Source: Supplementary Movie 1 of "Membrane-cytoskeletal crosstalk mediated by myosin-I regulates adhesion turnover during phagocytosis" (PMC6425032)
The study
The authors use cultured macrophages and antibody (IgG)-coated latex beads to ask what two actin-based, membrane-binding motor proteins, myosin 1e (myo1e) and myosin 1f, do in Fc-receptor-mediated phagocytosis, the uptake of antibody-coated targets.

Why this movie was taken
It is part of the basic description of where myo1e is found in live cells. A RAW264.7 mouse macrophage, with no knockout or drug treatment, expresses mScarlet-myo1e and Lifeact-EGFP (a label for F-actin) and is given 8 µm IgG-coated beads. Four panels, left to right: brightfield; EGFP-Lifeact (grey); mScarlet-myo1e (grey); merge with F-actin in green and myo1e in magenta. The round objects in brightfield outside the cell are beads. Elapsed time is printed at bottom left as minutes:seconds; the first frame has no readable clock and the last reads 15:00. There are 61 frames; the frame interval is not stated. Scale bar 5 µm.

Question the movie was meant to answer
Where and when are myo1e and F-actin found in the cell as it interacts with the beads, and how do the two signals compare in space and time?

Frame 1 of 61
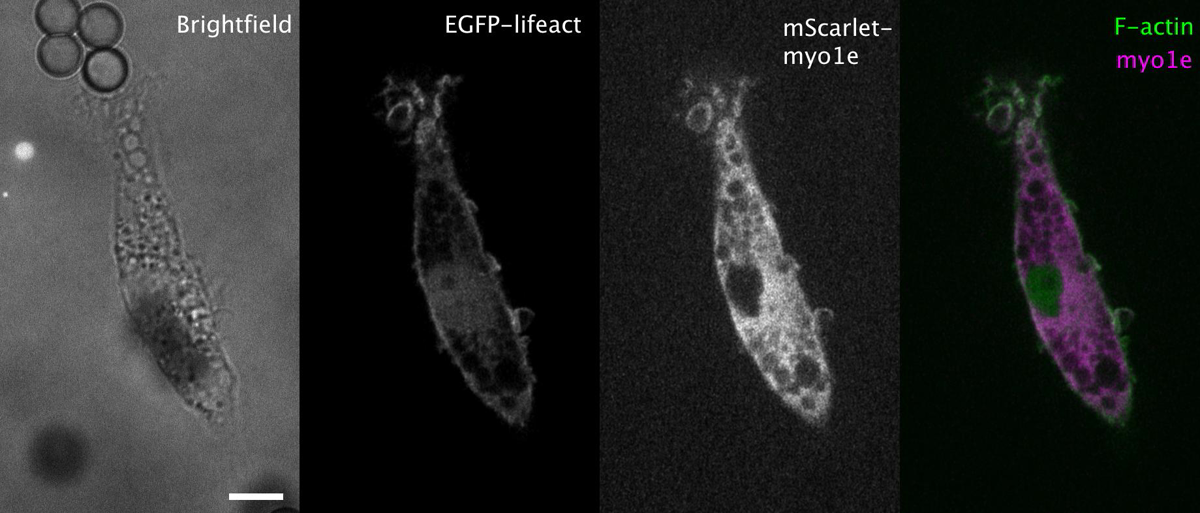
This macrophage takes up antibody-coated targets by binding their IgG with Fc receptors. In phagocytosis generally, receptor clustering triggers Syk and PI3-kinase signalling and Arp2/3-driven actin assembly, which pushes the membrane around the target as a cup until it seals into a phagosome. Myo1e binds F-actin through its motor head and acidic phospholipids through its tail (PMC13142426), so it could link the growing network to the membrane. The movie asks whether it joins F-actin at the cup, and when.

Uptake has not visibly begun. The cell is elongated, with its narrow end extending ruffles toward a cluster of four beads, but neither label outlines a bead. Lifeact marks F-actin in the ruffles and thin cortex, and myo1e is already in the same ruffles, including a ring about half a bead across. (By the scale bar the 8 µm beads would be only 4.4 µm wide, so bead diameters are the safer unit.) The ring is probably a curled ruffle or forming macropinosome. A small curved protrusion on the flank also carries both labels, suggesting that myo1e associates with actin-rich protrusions without bead engagement. Most myo1e is still a cytoplasmic pool, excluded from the nucleus and many vacuoles, available for recruitment. Lifeact-EGFP's nuclear signal probably reflects diffusion of this small probe rather than nuclear filaments.

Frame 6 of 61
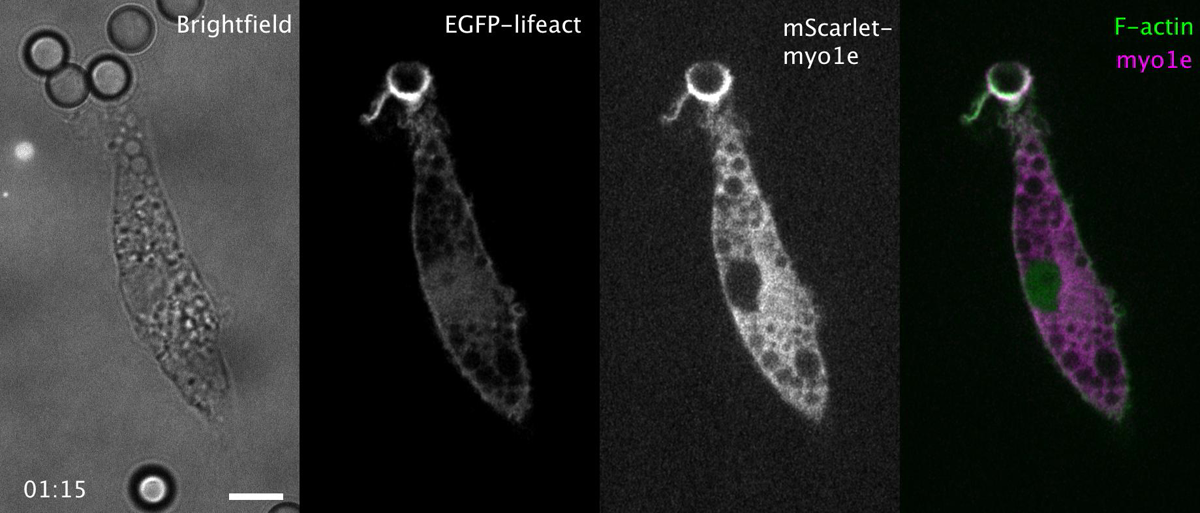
The macrophage has engaged one bead at its narrow end and is building a phagocytic cup. A faint short arc of both labels already lies on the bead's cell-facing side at 0:30, sharpens by 0:45, thickens into a cup by 1:00, and at 1:15 sends its arms most of the way round, with the far side faint and apparently still open. Fc receptors probably bind IgG progressively along the surface, triggering actin assembly beneath each new patch of membrane.

Myo1e accumulates at the base with F-actin, with no lag resolvable at 15 s sampling, and is now brighter there than in the cytoplasm, so it is concentrated at the cup. Along the advancing arms it reaches slightly farther than F-actin: at 1:15 the far side holds about 30% of its eventual myo1e but under 20% of its F-actin. Myo1e may therefore arrive at the rim first, although the bead is drifting and changing focus. The slight radial offset in the merge could reflect bead movement between exposures, so it does not establish separate layers.

The small curled ring has gone, consistent with a transient ruffle. A lateral projection beside the cup, relatively richer in F-actin than myo1e, reaches under the neighbouring bead, but no second cup has formed.

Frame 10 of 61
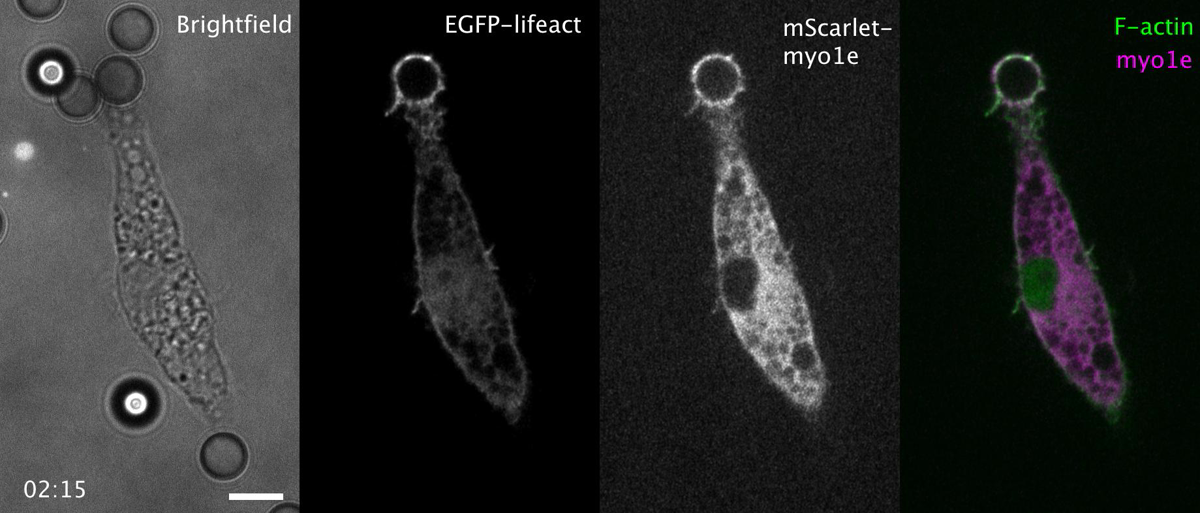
The macrophage extends its cup from the bead's base to the far side, enclosing it in this optical plane. The far arc strengthens through 1:30 and 1:45, and by 2:00 both labels form a continuous ring. The heavy basal band thins meanwhile, leaving a slimmer, more even, slightly punctate shell at 2:15. Probably actin assembly moved with the advancing membrane while older filaments at the base disassembled. The bead also shifted in focus, so some of the ring's widening and evenness may come from sectioning nearer its equator. A closed ring in one plane does not prove that the phagosome has sealed.

Myo1e runs a little ahead of F-actin on the far side. At 1:30 it is at about half its peak there while F-actin is at under a third, and at 1:45 it has reached its maximum while F-actin is still rising. It also declines at the base, so both labels move outward with the rim. An early arrival of myo1e could fit binding to the membrane as well as to filaments.

The bead remains at the cell tip, joined by a ruffled neck. The lateral projection has shortened to a stub, and the touching neighbouring bead has gained no coat.

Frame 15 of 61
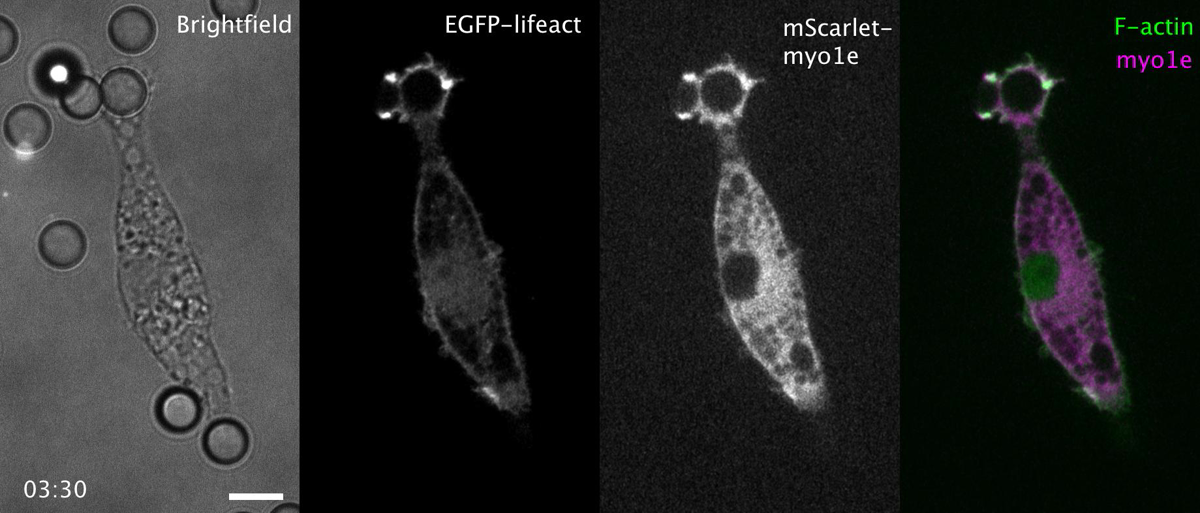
The macrophage has begun a second cup on the neighbouring bead while still holding the first at its tip. The projection beside the first bead thickens around 2:45, and by 3:30 two arms reach about halfway along opposite sides of the second bead, ending in bright tips that carry both labels. Fc receptors are probably engaging IgG there, with actin assembly strongest at the advancing rim. On both arms at 3:15 and 3:30 the myo1e front lies slightly beyond the F-actin front, by about 5° of arc. A lead in both arms is hard to explain by a simple shift between channels, although clipped brightness blurs the exact edge.

Around the first bead, the coat grows spiky, and by 3:30 its actin has fallen by roughly a quarter to a third except at bright foci, while myo1e barely changes. That myo1e is no brighter than in the cytoplasm, so it may be retained on membrane or may simply be cytoplasm around the bead. The bead shifts about a quarter of its diameter toward the cell body but is not internalized.

A ruffle on the flank carrying both labels swells by 2:45, then collapses without a bead. At the opposite end, both labels brighten beside a newly settled bead at 3:30, possibly an early contact response.

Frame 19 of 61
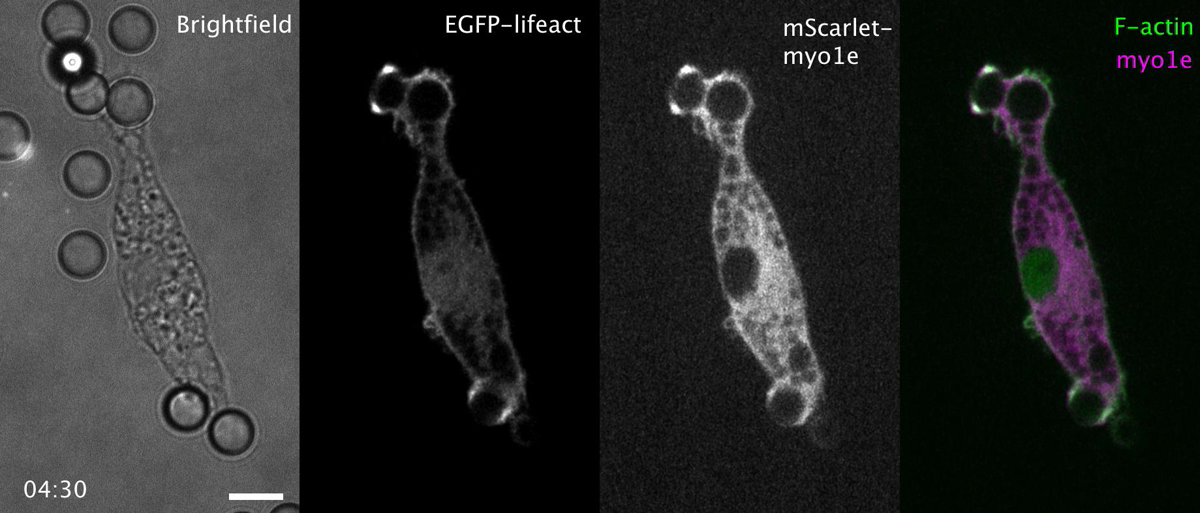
The macrophage is now building cups at both ends. Around the second bead, the arms creep past the bead's widest point, with F-actin and myo1e brightest at their tips while the base facing the first bead is weaker. This supports assembly concentrated at an advancing rim, although the far side does not look closed by 4:30. The myo1e front stays slightly beyond the F-actin front on both arms. At the opposite end, both labels form small patches through 4:15, then trace most of a third bead at 4:30. That jump may combine rapid cup growth with the bead settling into the optical plane. A fainter ring, clearest in Lifeact, marks the adjacent bead, possibly early contact.

The first bead's coat loses its bright foci and long spike. A smoother myo1e shell remains beside weakening actin, but only at cytoplasmic brightness, so it does not establish membrane retention. The bead moves roughly another quarter of its diameter inward, and the neck broadens as vacuole-rich cytoplasm fills it, probably helping accommodate the bead.

A bead-free flank loop, mainly actin-rich, swells by 4:00 and then shrinks.

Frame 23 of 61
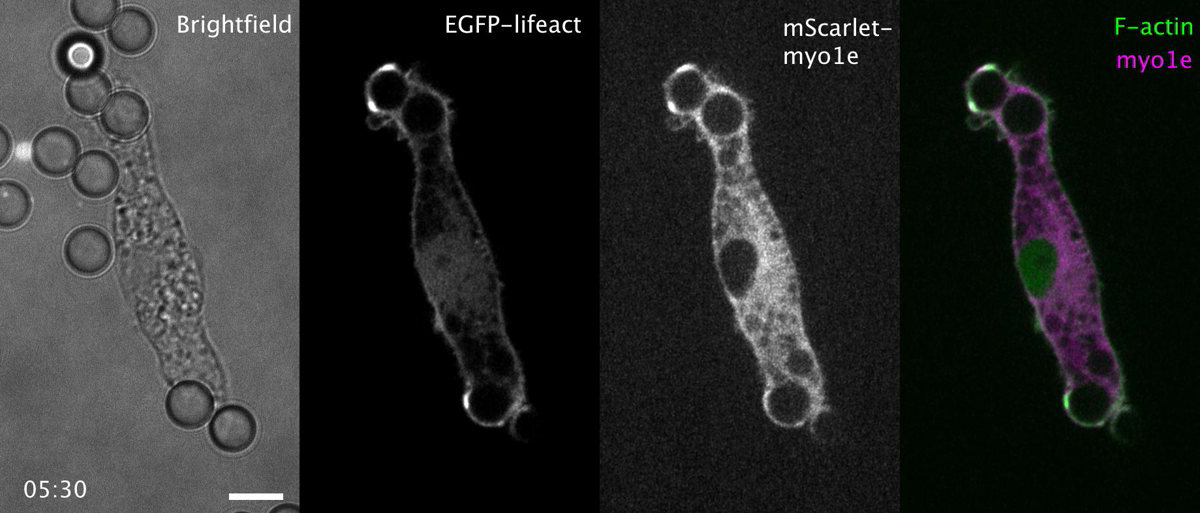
The macrophage now encloses beads at both ends in this plane. Around the second bead, the arms approach each other on the far side, and by 5:30 a thin line of both labels joins them. The arms remain far brighter than the middle of this last-covered stretch, which holds only about a third of the signal it could carry if it matched them, so the closing region is still being filled. Myo1e is enriched in the arms too, though the merge is relatively richer in F-actin. The third bead's coat also becomes a fuller ring, strongest on one flank; a shift toward its equator may contribute, and neither ring proves sealing.

The first bead moves about another quarter of its diameter inward as the neck shortens and widens, without a strong actin ring, so forces elsewhere in the cell may draw it in. Myo1e still outlines it, but no more brightly than the surrounding cytoplasm.

The faint ring on the fourth bead gives way to a short curled protrusion against its cell-facing side, which could be a ruffle or the start of a cup. Beads beside the flank gain no coat in this plane, so proximity alone does not trigger visible recruitment. A thin loop carrying both labels appears beside the second bead, probably a ruffle.

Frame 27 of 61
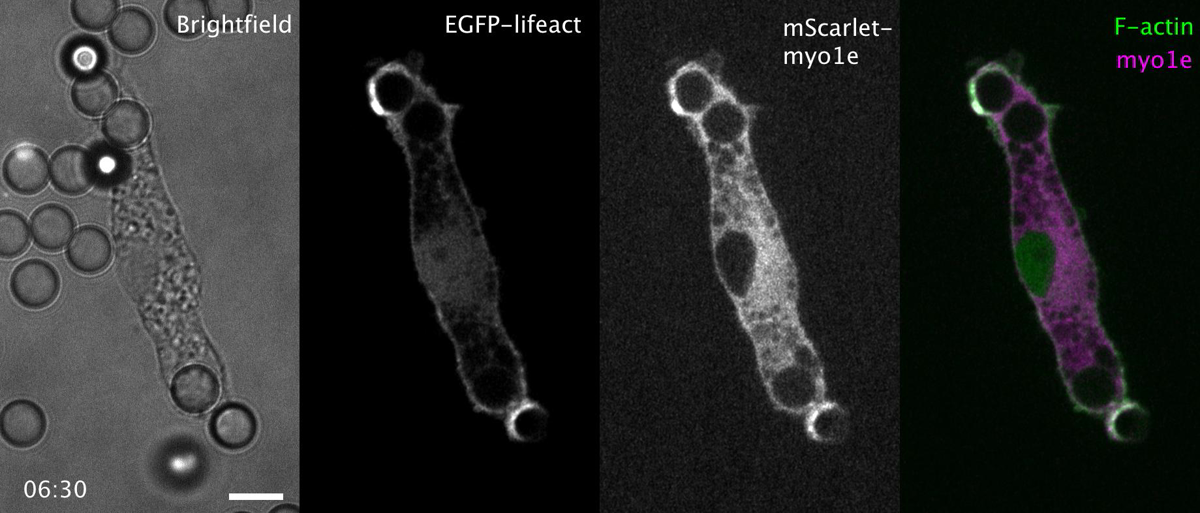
The macrophage is now switching its actin machinery from the third bead to the fourth. The curled protrusion on the fourth bead spreads into an arc along its cell-facing side by 6:00, thickens into a crescent at 6:15, and by 6:30 its arms reach most of the way round, with the far side still weak. Myo1e rises with F-actin again, with no resolvable lag.

Around the third bead, the strong flank actin fades within about a minute while the bead moves roughly a third of its diameter inward, suggesting coat disassembly as the phagosome matures, although sealing is not shown. Myo1e there falls close to the cytoplasmic level, so it is not visibly retained once actin goes.

The second bead, at the same time, finishes its far side. The last-covered stretch roughly triples in both labels, mostly between 6:00 and 6:30, and becomes a thick outer crescent. One cell can therefore build a coat on one bead while it dismantles a coat on another.

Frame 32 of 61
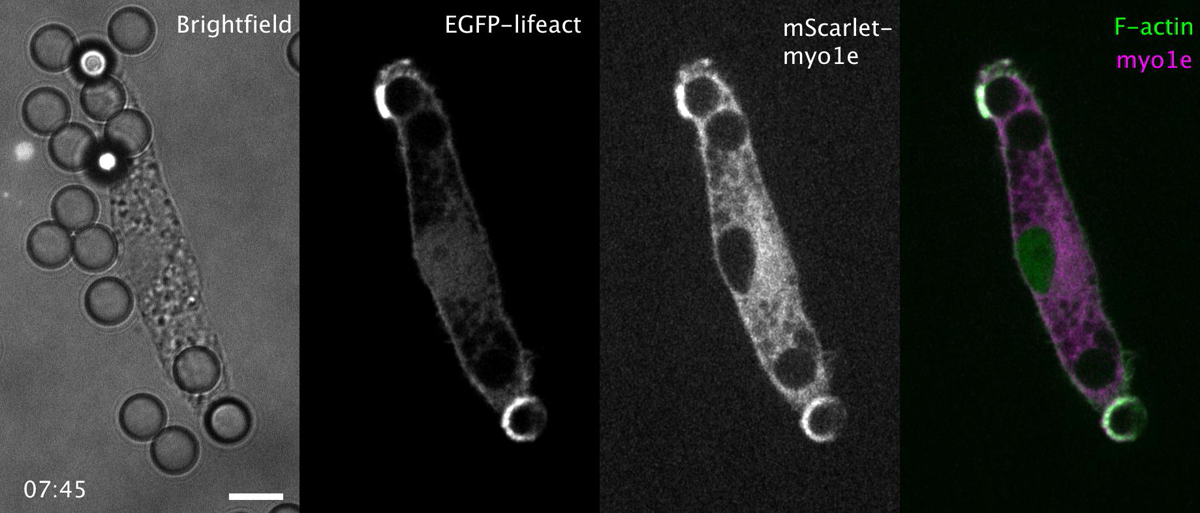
The macrophage completes the fourth bead's coat only slowly after a fast start. Cup arms covered most of the bead within about 30 s, yet over the next 75 s the far side gains only a thin line of F-actin and myo1e, while the side toward the cell and one flank stay strongest. Perhaps membrane or actin supply limits closure, though the bead also changes focus, and sealing is still unproven.

The third bead, now without a distinct coat of either label, moves nearly half a bead diameter inward. Transport therefore continues without a strong local actin shell.

Around the second bead, the crescent contracts into a short, intense plaque of both labels on the outer flank, suggesting sustained local assembly. Both beads at this end move about a fifth of a diameter inward.

Myo1e again accompanies these coats, but thin projections beside the fourth cup carry mainly F-actin, so actin alone does not set myo1e enrichment. Beads touching the flank still recruit no distinct coat in this plane.

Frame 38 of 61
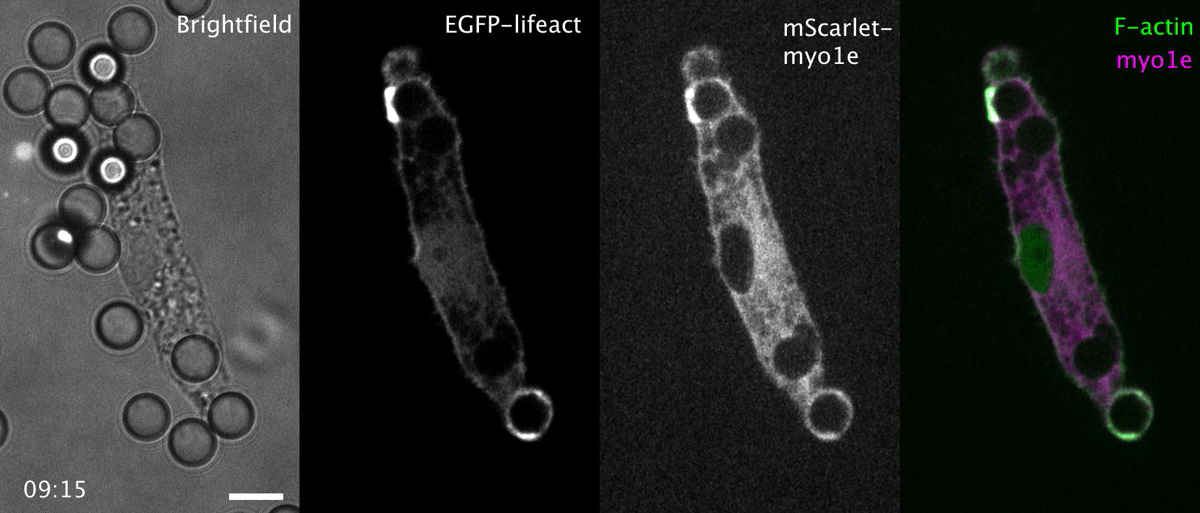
The macrophage finishes extending the fourth bead's coat and begins dismantling its early, cell-facing part. The far side strengthens from 8:15, the base weakens, and by 9:15 both labels form a slimmer, more even ring, brightest on the outer side. This repeats the first bead's sequence, with actin assembly probably moving outward as older filaments turn over. The bead also settles into focus, which contributes to the evenness, so sealing remains unproven. It stays at the tip while the uncoated third bead moves about a quarter of a diameter deeper, so enclosure and inward transport are separate steps.

Beside the nucleus, the cortex touching a flank bead gains F-actin and begins to indent by 8:45–9:15, while myo1e there rises little. This may be an early response to Fc-receptor contact, and here F-actin is the first label to change clearly.

The second bead's flank keeps its intense plaque of both labels for the whole 90 s, longer than a brief assembly pulse, perhaps because receptor signalling continues there.

Beyond it, a small cap of F-actin and myo1e grows into a faint loop about two-thirds of a bead wide. It coincides with a bead lying out of the focal plane, so it may be a section through a new cup, though a ruffle is possible.

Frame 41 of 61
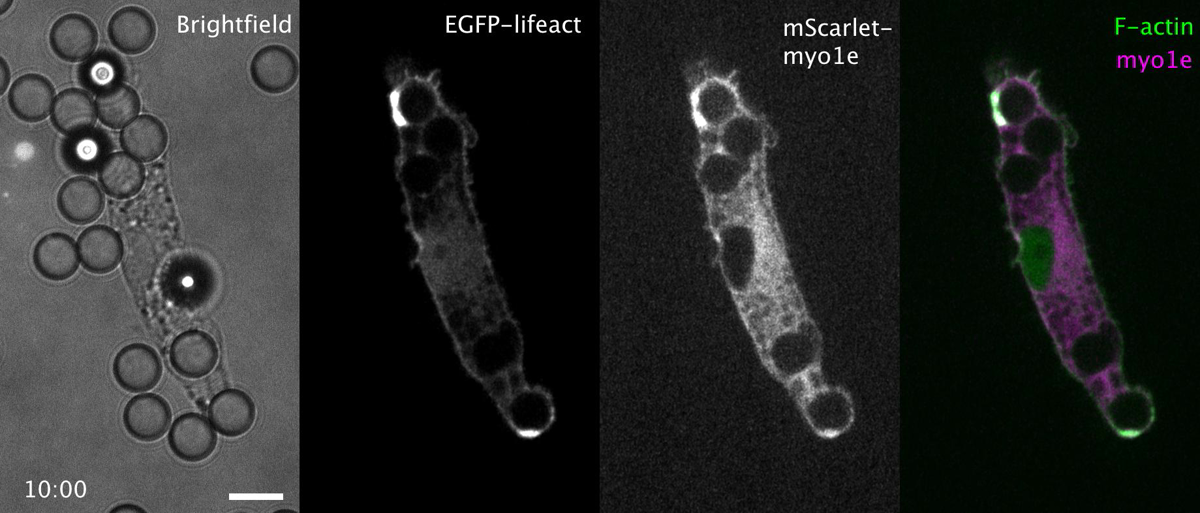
The macrophage draws a fifth bead down into its cytoplasm beside the first. This bead sat above the focal plane at 9:15, comes into focus by 9:45, and opens a growing hole in both labels. Only a thin rim of F-actin and myo1e surrounds the hole, without a strong cup, so any actin-rich cup probably formed higher up and turned over before the bead reached this plane.

On the flank beside the nucleus, the cell strengthens its response to the touching bead. Myo1e now joins the contact patch, nearly doubling there by 9:45, and both labels outline a shallow concave base with small lips at its two ends. This looks like an early phagocytic cup.

Around the fourth bead, F-actin and myo1e fade along the sides and condense into a short, bright plaque at the outermost pole by 10:00. Loss from base to tip suggests actin assembly persists longest where the membrane arrived last, possibly at closure, though sealing is not shown.

The second bead's plaque persists. The loop beyond it fades to a hazy cap with thin projections while its bead stays above focus, so a ruffle and a cup section both remain possible. Another bead settles above the mid-cell without a visible response in this plane.

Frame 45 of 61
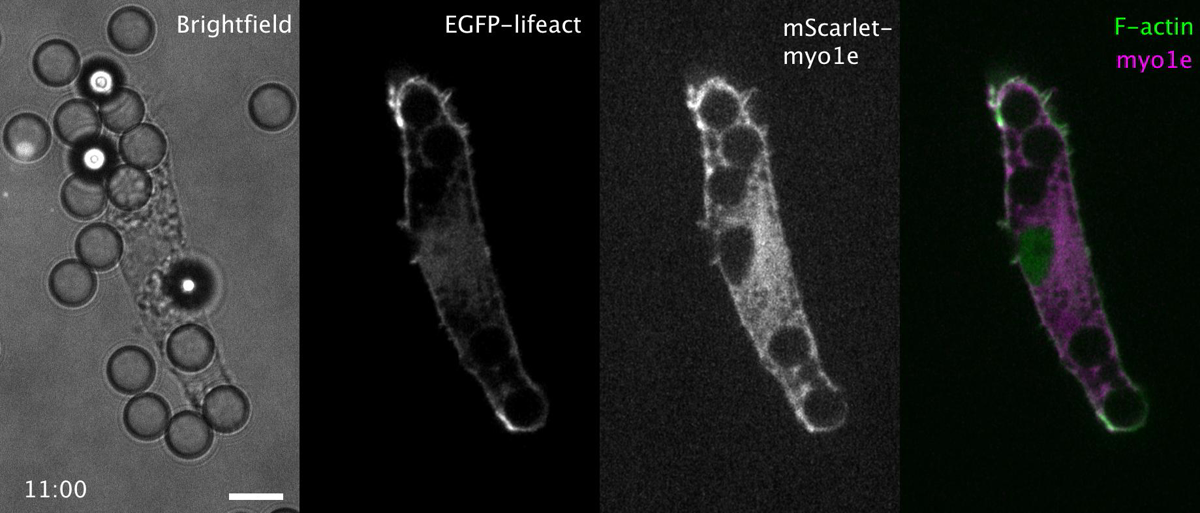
The macrophage is taking down the actin plaques that lingered on its outermost beads while it opens a new cup on the flank. Around the fourth bead, the polar plaque stays intense through 10:15, then weakens and shifts within about 30 s to one flank, ending as a thinner band continuous with the cortex. It therefore does not simply mark a fixed closure point; cortical remodelling is another possibility. Cytoplasm also fills that side of the neck, so the bead bulges less, although it moves inward only slightly.

Beside the nucleus, the contact patch peaks at 10:15 and then clears by 10:30, leaving two short arms with both labels on either side of the flank bead. Actin assembly has probably moved from the base to the advancing rim, as in the earlier cups.

The second bead's plaque persists to 10:45, then drops sharply into scattered foci by 11:00, after nearly four minutes. Myo1e falls with F-actin at both tip sites, which fits dependence on actin assembly or on a shared upstream signal. A myo1e-rich band remains over the second bead's outer side, possibly just a thin layer of cytoplasm.

The first and second beads move slightly inward and the fifth about a third of a diameter, again without strong actin shells around the first and fifth.

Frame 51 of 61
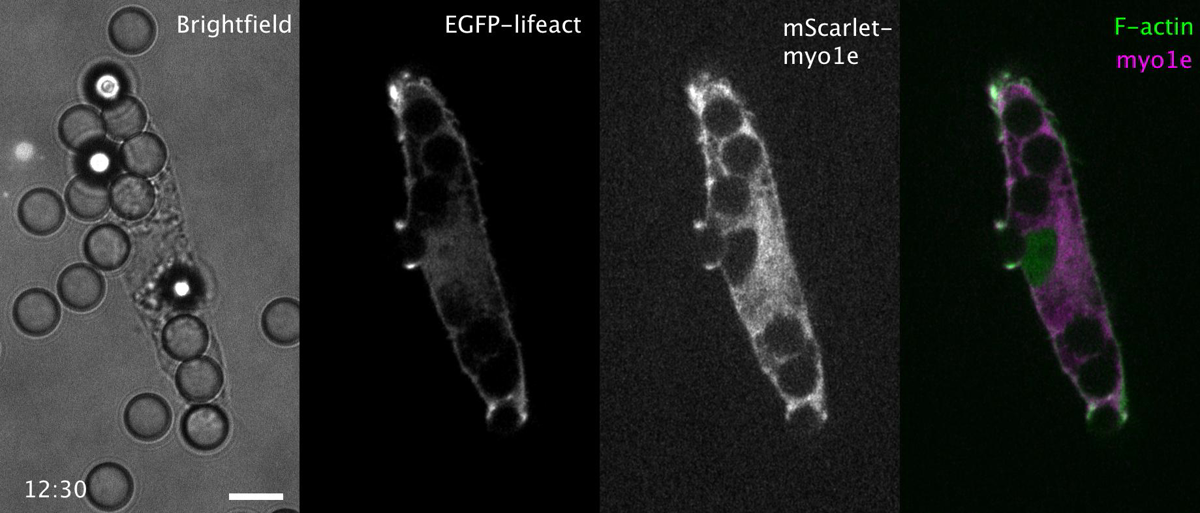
The macrophage pulls in its fourth bead, extends the flank cup, and starts another cup at the tip. The fourth bead moves more than three-quarters of its diameter inward, about half of that between 11:15 and 11:45, then slows once it meets the third. F-actin and myo1e brighten at the cell's end as it withdraws. Tip contraction, or actin assembly behind the bead, could drive this step, but the movie cannot separate them.

The vacated tip sends out two short arms by 11:45, which by 12:30 grip a sixth bead with both labels brightest at their ends. Beside the nucleus, the two existing arms lengthen and brighten from about 11:15, and by 12:30 form a cup about halfway round the flank bead, with bright tips and a weaker base. Myo1e is enriched with F-actin at these advancing rims. On the flank its front lies marginally beyond that of F-actin on both arms, close to the resolution limit; at the sixth bead no lead is visible.

The second bead's plaque reassembles by 11:45, so its earlier drop was a fluctuation rather than final disassembly. Both labels recover together while the bead moves slightly inward.

